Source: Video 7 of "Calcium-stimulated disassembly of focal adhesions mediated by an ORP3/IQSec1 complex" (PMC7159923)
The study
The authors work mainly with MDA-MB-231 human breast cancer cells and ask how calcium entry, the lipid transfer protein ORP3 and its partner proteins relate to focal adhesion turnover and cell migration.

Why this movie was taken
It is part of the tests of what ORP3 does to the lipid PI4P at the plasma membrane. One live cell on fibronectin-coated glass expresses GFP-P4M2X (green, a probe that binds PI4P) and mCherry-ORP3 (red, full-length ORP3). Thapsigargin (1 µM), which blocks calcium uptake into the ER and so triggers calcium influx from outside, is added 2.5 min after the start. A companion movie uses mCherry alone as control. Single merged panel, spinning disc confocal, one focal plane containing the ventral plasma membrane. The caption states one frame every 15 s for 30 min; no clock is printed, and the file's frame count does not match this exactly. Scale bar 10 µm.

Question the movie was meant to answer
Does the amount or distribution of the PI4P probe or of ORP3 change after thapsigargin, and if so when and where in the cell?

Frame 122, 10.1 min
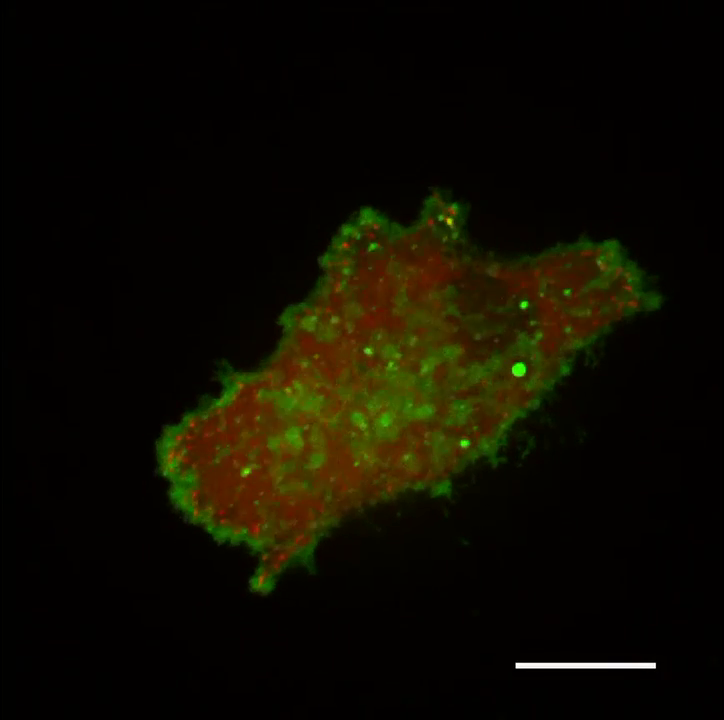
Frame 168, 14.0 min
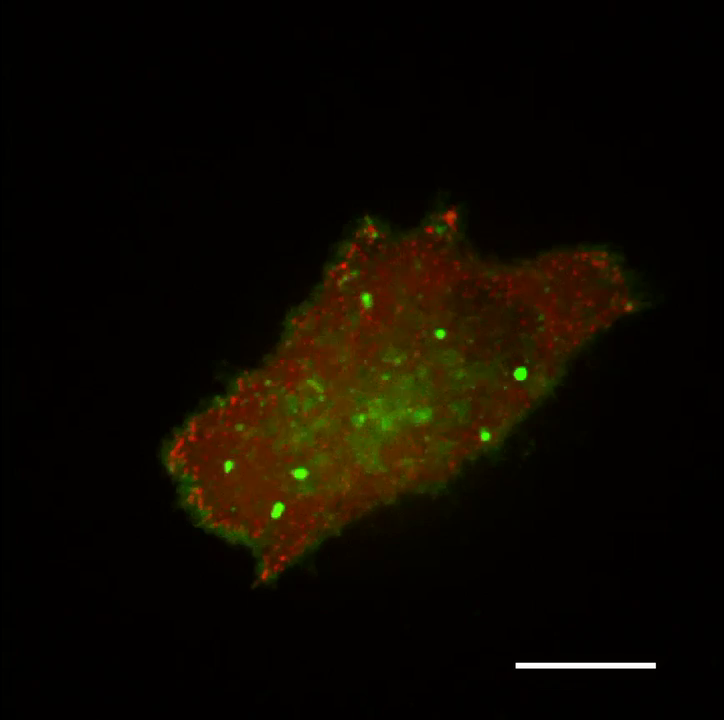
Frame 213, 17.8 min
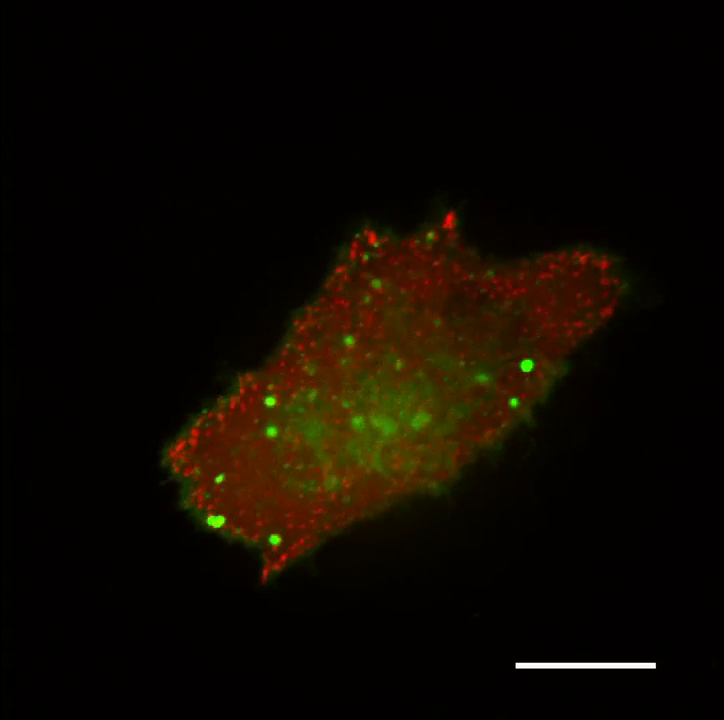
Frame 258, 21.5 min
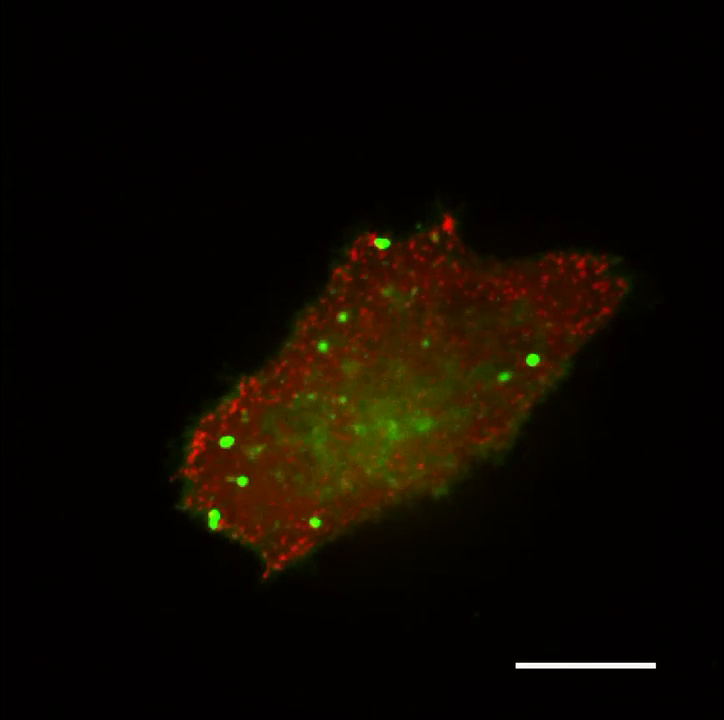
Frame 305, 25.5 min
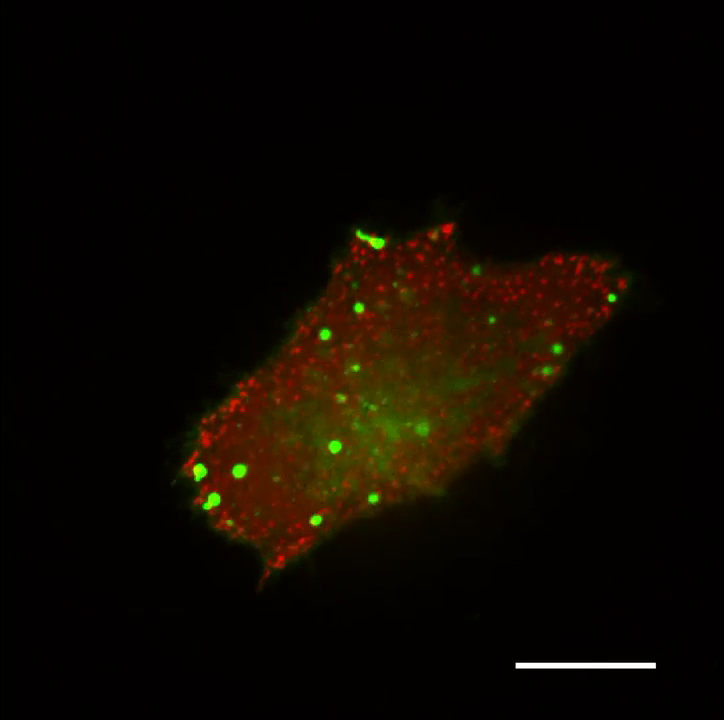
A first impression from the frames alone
As the plasma membrane loses PI4P probe, intense filled bodies of about 1 µm appear, then tubulate, meet and round up. The frames show the rim fading from about 8 min while compact GFP-P4M2X bodies appear and persist. By 14 min there are several, and by 24-30 min about a dozen, some clearly larger after apparent joining. They look filled rather than ring-shaped. Known from other work: P4M probes can bind endosomal PI4P once released from the plasma membrane. Inference: the bodies could be late endosomes unmasked by freed probe, internalised plasma membrane that kept its PI4P, or a compartment gaining new PI4P by ER-to-endosome exchange. Each gives ORP3 recruitment a different meaning: loss, relocation or rerouting of PI4P. A matching build-up was not noted in the mCherry-only cells.

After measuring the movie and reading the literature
PI4P probe moves from surface to vesicles
In the one cell filmed, as the cell surface loses its marker for the lipid PI4P, about a dozen small bright moving bodies build up inside; the authors already call this a move to "presumably endosomes", and whether single bodies truly gain the lipid or only move into the focal plane cannot be told.

What cannot be tested comes first. There is one cell, one focal plane, no organelle marker and no binding-dead probe, and body cores are saturated. A test meant to separate true brightening from movement into focus did not discriminate.

What is seen is firm. After thapsigargin the rim loses about three quarters of its PI4P signal, half of the fall being done at frame 112, while red does not fall. Small intense bodies build up in the same period: about half a body per image before the drug, 11.5 in the last minutes. Planted spots show that the detector misses more on the bright early background, an effect of about two-fold, so the rise is smaller than the raw counts but remains. A few mobile spots precede frame 104. Two of two control cells, without ORP3, lack the build-up: 0.04-0.12 bodies per image although 25-62% of planted spots were found. The bodies move, two sites send out tubules 2.4-3.2 µm long, and one meeting followed closely ends in a lobed cluster, so fusion is not shown.

The best explanation is that endosomal organelles become visible as the surface pool of probe is lost. The paper reports that a PI4K inhibitor, before any thapsigargin, sends the probe to intracellular compartments, and one cell in Fig. 4 supplement 1E shows it. Another group states that freed probe associates with the Rab7 compartment. Organelle identity here is inferred.

Does each body gain PI4P? Ten of 34 tracks rise at least three-fold in place without narrowing, nine of them after frame 170, when rim loss was nearly complete; that would not be expected from unmasking alone. But 24 tracks do not qualify: nine have no forerunner, eight rise too little, two narrow, two move and three are saturated. Six recovering dips, probably excursions from the plane, show almost no change of width, so an unchanged width does not exclude focal movement. Local PI4P gain therefore stays possible and unproven. ORP3 is not enriched on most bodies, though compression makes this weak. The bodies hold about 3% of the lost signal, a lower bound, so where most of it went is not answered.

The source paper already reports the core event: the Video 7 caption names redistribution to "presumably endosomes", and Fig. 7C shows this same cell. Fig. 7E, with ORP3 lacking its lipid domain, keeps surface probe and has perinuclear signal but no scattered set. The model figure omits endosomes. New here are only the time course, tubules, contacts and the checked control. The result is real and largely ordinary for this probe. A z-stack with Rab7 and LAMP1 markers and PI4K2A loss would decide the rest.

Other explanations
1. Movement into the focal plane: sole cause of the whole build-up about 10%; a cause of many single onsets about 60%. For: 9 of 34 tracks have no forerunner, 2 narrow while brightening, one flickers, dips occur without widening. Against: a lasting rise in number, and ORP3 puncta nearby stay sharp. Red sharpness rises through the movie (1.9 to 6.1), which could be puncta forming or focus improving, so a focus change is not excluded.
2. Internalised plasma membrane that kept PI4P, as main cause 15%. For: the top body arises beside the rim, early spots lie near the ruffling edge. Against: body 1 appears in a dark gap and exceeds nearby membrane. Untested: no dextran or membrane dye.
3. Detector bias as sole cause 3%.
4. Lipid-independent aggregates 5%. Tubules argue for membrane; binding-dead probe not available.
5. Lysosome damage with PI4K2A 10%. Known pathway (PMC7617826, abstract only). Against: control cells with the same thapsigargin lack bodies.
6. ORP3 delivering PI4P to them, under 10%: not enriched on most; compression ringing makes this red measure weak.
Percentages overlap; causes can act together.

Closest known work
Nearest: PMC7159923 (source, passages and figures opened): same bodies in the same cell, presumed endosomes. Left as new: only the count over time, tubules, contacts and the spike-in-checked control.
PMC11099152 (opened at passages): (2x)P4M freed from the PM associates with Rab7 compartments (transient BRET rise) and it cites Baba 2019 for PI4KA inhibition. Same probe and shift; differs in drug, cell type and population readout.
PMC10491111 (opened at passages): surface PI4P loss after GSK-A1 in COS-7; ORP3 overexpression did not speed clearance there. Goes against a general ORP3 effect but lacks thapsigargin.
PMC4931008 (opened at passages): Arf6 knockout raises endosomal PI4P, with tubules in part from PI4P endosomes. Long-term knockout.
PMC7617826: abstract only. PMC3987136 (Hammond 2014): not available, not read.

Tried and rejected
"One by one switch-on" as a headline: dropped, since 10 of 34 tracks fit and focal movement is not excluded. Widening as proof against defocus: rejected, because saturation inflates width (body 1 has too few unsaturated images) and dips do not broaden. Simple detectors: counted membrane patches, replaced by a strict one with spike-ins. ORP3 on bodies: weak measure owing to compression ringing. Filled versus ring and true fusion: blocked by saturation and 15 s sampling.

